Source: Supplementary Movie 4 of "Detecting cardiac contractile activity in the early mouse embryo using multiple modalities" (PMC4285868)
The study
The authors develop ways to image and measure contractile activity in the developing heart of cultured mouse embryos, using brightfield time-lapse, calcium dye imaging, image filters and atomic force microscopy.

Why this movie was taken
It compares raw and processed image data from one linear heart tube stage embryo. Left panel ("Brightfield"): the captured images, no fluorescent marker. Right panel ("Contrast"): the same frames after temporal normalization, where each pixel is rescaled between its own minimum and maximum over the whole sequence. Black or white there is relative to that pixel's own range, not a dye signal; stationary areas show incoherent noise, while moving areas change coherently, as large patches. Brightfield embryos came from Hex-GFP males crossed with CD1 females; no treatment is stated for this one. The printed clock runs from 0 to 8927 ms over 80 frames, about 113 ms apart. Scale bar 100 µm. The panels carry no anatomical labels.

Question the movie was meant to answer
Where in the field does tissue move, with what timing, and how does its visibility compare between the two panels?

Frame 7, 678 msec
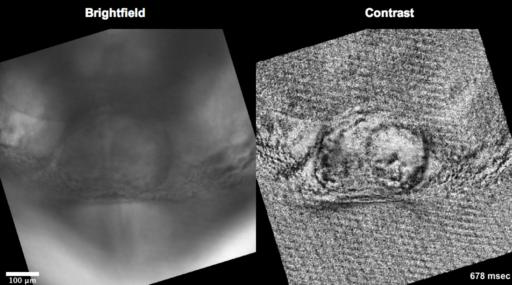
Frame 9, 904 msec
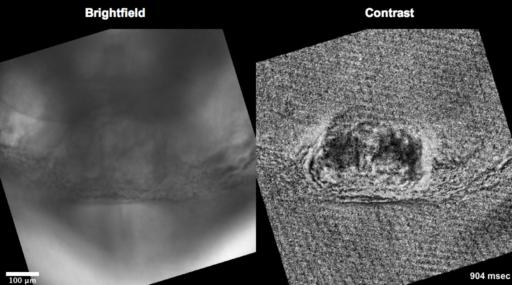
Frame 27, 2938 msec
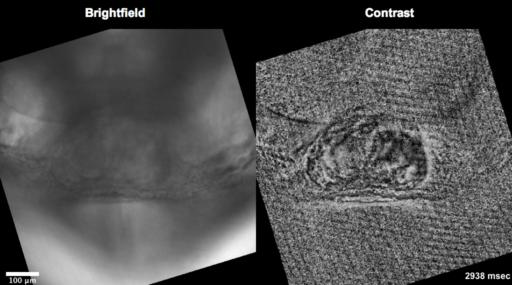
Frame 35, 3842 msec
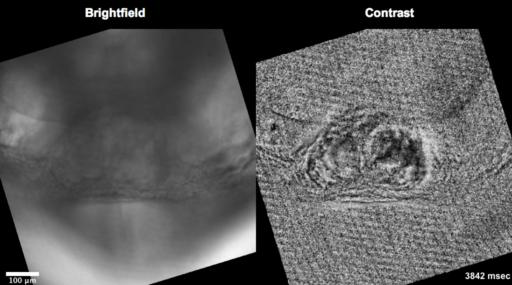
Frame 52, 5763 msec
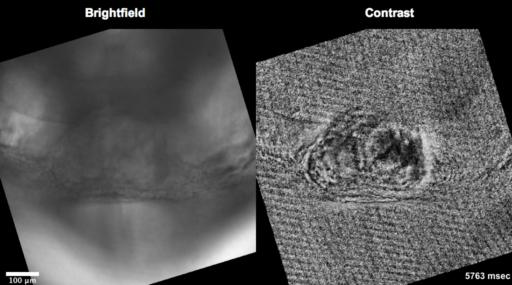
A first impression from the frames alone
One side leads every beat, suggesting a dominant pacemaker on one inflow side. Seen: the same lobe darkens first in all nine recorded shortenings and also lightens first. Its earliest change is at the caudal outer corner (frames 32 and 66 show this most clearly). The opposite lobe follows by less than one sampling interval on average, and its own darkening also begins caudally. Inference: activation probably enters through paired inflow limbs, with one side persistently ahead, which would be a functional left-right asymmetry before or around looping. The panels do not give embryo left and right, and a mechanical pull or an oblique viewing angle could bias the apparent order.

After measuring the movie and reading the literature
One side of the embryonic heart contracts first
In this one early mouse heart the lobe at picture left, which is the embryo's right, starts all nine recorded beats about 75 milliseconds before the other lobe, as the source paper already states and plots.

The first reader's observation is right for this embryo, and the source paper already reports it. The step from there to a dominant pacemaker is untested, and the one calcium movie does not support it.

The heart shortens nine times. The lobe at picture left darkens first in 9 of 9 shortenings, by a mean of 76 ms, and recovers first in 10 of 10. Raw brightfield gives 68 ms, so the filter did not make the lag. Motion measured by optical flow gives the same order in 9 of 9 beats, even after the bulk shift of the heart is removed. All lags are shorter than one 113 ms frame, so only the sign and the mean are firm. Small boxes are less tidy: 7% of left-right pairs do not show the lead, and lags vary as much inside the left lobe.

The caudal outer corner of that lobe is the earliest of four regions in 9 of 9 beats. The other lobe's caudal part moves before the leading lobe's rostral part. So the wave runs caudal to rostral as much as side to side, which fits a start in the inflow limbs with one slightly ahead.

In Movie 2, one embryo at four stages, the same side leads in 36 of 36 onsets. In the calcium movie it does not: the caudal regions rise left-first in only 9-10 of 17 beats, and the signal decays first at picture right in 17 of 17. Only a rostral pair rises left-first throughout. The force records in Figure 6 show no faster right side, though they are from an earlier stage.

Contraction starting in the embryo's right limb is the best reading here. A pull on the tissue or a tilted view remains possible, since tissue beside the heart also moves early. Activation was not recorded in this embryo, so electrical order, a single pacemaker and any link to laterality are inferences. Two brightfield recordings cannot show that one side usually leads.

Figure 5 says the initial site of contraction is on the right side and plots Right ahead of Left. The compass in Figure 2 places the embryo's right at picture left, which answers the reader's worry about orientation. Tyser and colleagues describe lateral, then caudal-rostral calcium spread and right-sided confinement under channel block. What remains new is the lag, the caudal start and the repeat in Movie 2, all small additions to a published result.

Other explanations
Pull or oblique view biases apparent order (about 15%): for, outside tissue at picture left moves early and calcium is nearly simultaneous; against, order survives removal of bulk shift and holds for local area change, 9 of 9. Local pulling is still not excluded. Two coupled pacemakers, or a broad caudal start with right slightly ahead: compatible, cannot be separated at 113 ms, and better than a single site for the calcium movie. Fixed bias of the brightfield setup (about 5%): untested, needs re-mounting. Readout or compression (under 3%): within-lobe medians near zero, but camera timing was not tested directly. Normalization (under 2%): raw panel gives 68 ms.

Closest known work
PMC4285868 (source, opened): same movie and same leading side, stated and plotted. Left as new: only the size of the lag, the caudal start, and the repeat in Movie 2. PMC5059139 (Tyser 2016, passages opened): calcium spreads laterally across the mouse crescent midline, then caudal to rostral (data not shown there); channel block first confines it to one side, the right in the figure legend; cites Goss 1952 for pacemaker activity on either side. Same: lateral start, later caudal-rostral spread. Differs: no score of leading side in the passages read. PMC11357989 (title and abstract opening only): early left-right asymmetry of heart tube shape. PMC5665463 (passages opened): HCN4 and frog laterality, not beat order.

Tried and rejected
Normalization as cause: raw panel agrees. Choice of region: large boxes and matched random boxes agree, though 7% of small raw boxes do not. Bulk shift: removed, order stays. Calcium as support: left looked brighter by eye, but timing gives no steady lead. Block-wise onset map: noisy where contrast inverts, used only for the early tissue outside the heart. An early statement of mine that the caudal box leads by comparing 20% with 30% levels was unfair; boxes are now compared at equal levels.

